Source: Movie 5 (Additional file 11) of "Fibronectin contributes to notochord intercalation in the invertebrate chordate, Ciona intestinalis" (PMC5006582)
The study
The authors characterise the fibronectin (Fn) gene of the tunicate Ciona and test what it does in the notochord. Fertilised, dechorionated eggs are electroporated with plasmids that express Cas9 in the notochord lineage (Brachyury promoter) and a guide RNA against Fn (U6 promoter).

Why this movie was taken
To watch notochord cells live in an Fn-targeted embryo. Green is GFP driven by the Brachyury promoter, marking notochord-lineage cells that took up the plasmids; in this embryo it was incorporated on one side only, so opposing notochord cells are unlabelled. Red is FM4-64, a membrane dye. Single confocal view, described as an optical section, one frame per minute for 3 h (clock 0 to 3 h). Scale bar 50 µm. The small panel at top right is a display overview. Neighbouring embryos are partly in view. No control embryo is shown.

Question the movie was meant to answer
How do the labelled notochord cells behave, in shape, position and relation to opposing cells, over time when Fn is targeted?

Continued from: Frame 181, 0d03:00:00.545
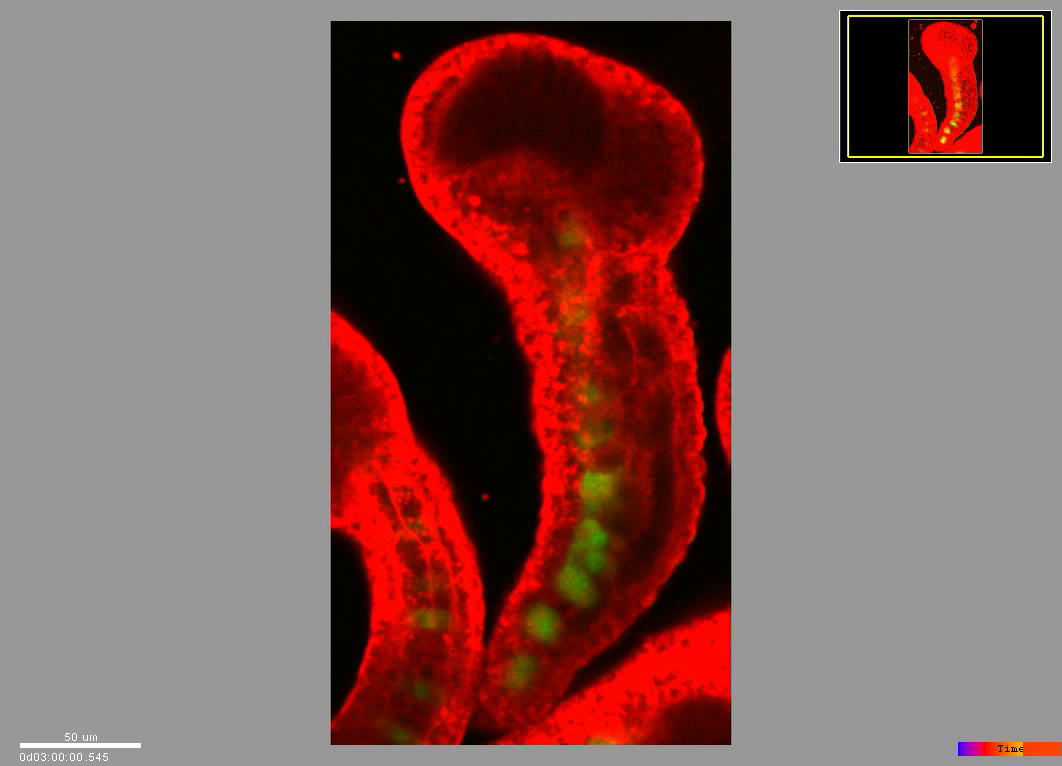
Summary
The Ciona notochord normally forms when left and right precursors crawl mediolaterally, wedge between one another and stack into a single-file rod, probably guided by surrounding matrix. In this Fn-targeted embryo, the Brachyury-GFP cells began as a cohesive block about 80 µm long on one side (0:00). The block bent and then straightened as the trunk–tail waist formed (0:21–0:55). From about 1:00 it lengthened with the tail, and its midline edge sharpened into wedge-shaped teeth by 1:52, while its border with the nearer muscle stayed smooth. The labelled cells then spread steadily: the spacing from a prominent mid-block cell to the rearmost rose from about 50 µm (1:52) to 65 µm (2:19) and about 80 µm (3:00). Separate cell bodies could be seen from about 2:15, and the two rearmost lost their GFP bridge between 2:29 and 2:48. By 2:48 an apparent unlabelled cell sat between labelled ones, while a rear-middle pair drew apart slightly but stayed joined to the end. The embryo grew from about 180 to over 270 µm by 2:34, and its tail bent toward the labelled side. It also shifted and probably rolled at 2:20, and abrupt GFP and FM4-64 steps reflect detection, not biology.

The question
The movie answers this partly. The labelled cells change shape: they become wedge-shaped or squarish and spread along the tail (1:36–3:00). They keep making protrusions: a GFP-only movie of the same embryo, apparently spanning more depth, shows thin midline-directed processes on the rear cells (about 2:00–2:19). They keep their order, and most stay offset toward one side, with an unlabelled strip beyond them; after 2:20 that offset may be partly dorsal–ventral. Interdigitation looks partial: the rearmost cells are separated by unlabelled gaps (2:34–3:00) and one probable opposing cell lies between labelled cells (2:48–3:00), while the joined pair does not clearly cross. Intercalation therefore seems incomplete or slow, not absent. With no control, no proof of Fn loss and one optical section, the movie cannot attribute this to Fn; unlabelled cells may also supply Fn.

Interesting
1. The tail keeps elongating while intercalation stays incomplete (1:19–2:34). Muscle, epidermis or the unlabelled notochord cells may drive part of the stretching. Between 1:19 and 1:36, though, the labelled block lengthened proportionally more than the embryo, so its own convergence probably contributes. I am confident of the elongation, but not of its source. Measuring elongation rates against controls, and in embryos whose notochord is blocked on both sides, would test this.

2. Interleaving looks uneven: the two rearmost cells separate while the pair ahead stays joined (2:34–3:00). Another embryo from this study, with GFP on both sides, shows a similar contrast: single spaced cells at the tail tip behind a front that is still several cells wide. Posterior notochord cells also often intercalate in prickle mutants (PMC4892338). The rear cells might belong to the secondary notochord lineage and depend less on Fn, or be narrowed by the tapering tail. My confidence is moderate for the pattern and low for the cause. Three-dimensional imaging with lineage markers and Fn staining would test it.

3. The tail bends toward the labelled side (2:34–3:00). It bends before the neighbour on that side touches it at about 2:44. Unequal elongation could cause this, but so could normal ventral bending by actomyosin on the notochord's ventral side (PMC7661463), or later crowding. The bend is certain, its cause is not. Isolated embryos of known orientation, with either side targeted or control-labelled, would separate these.

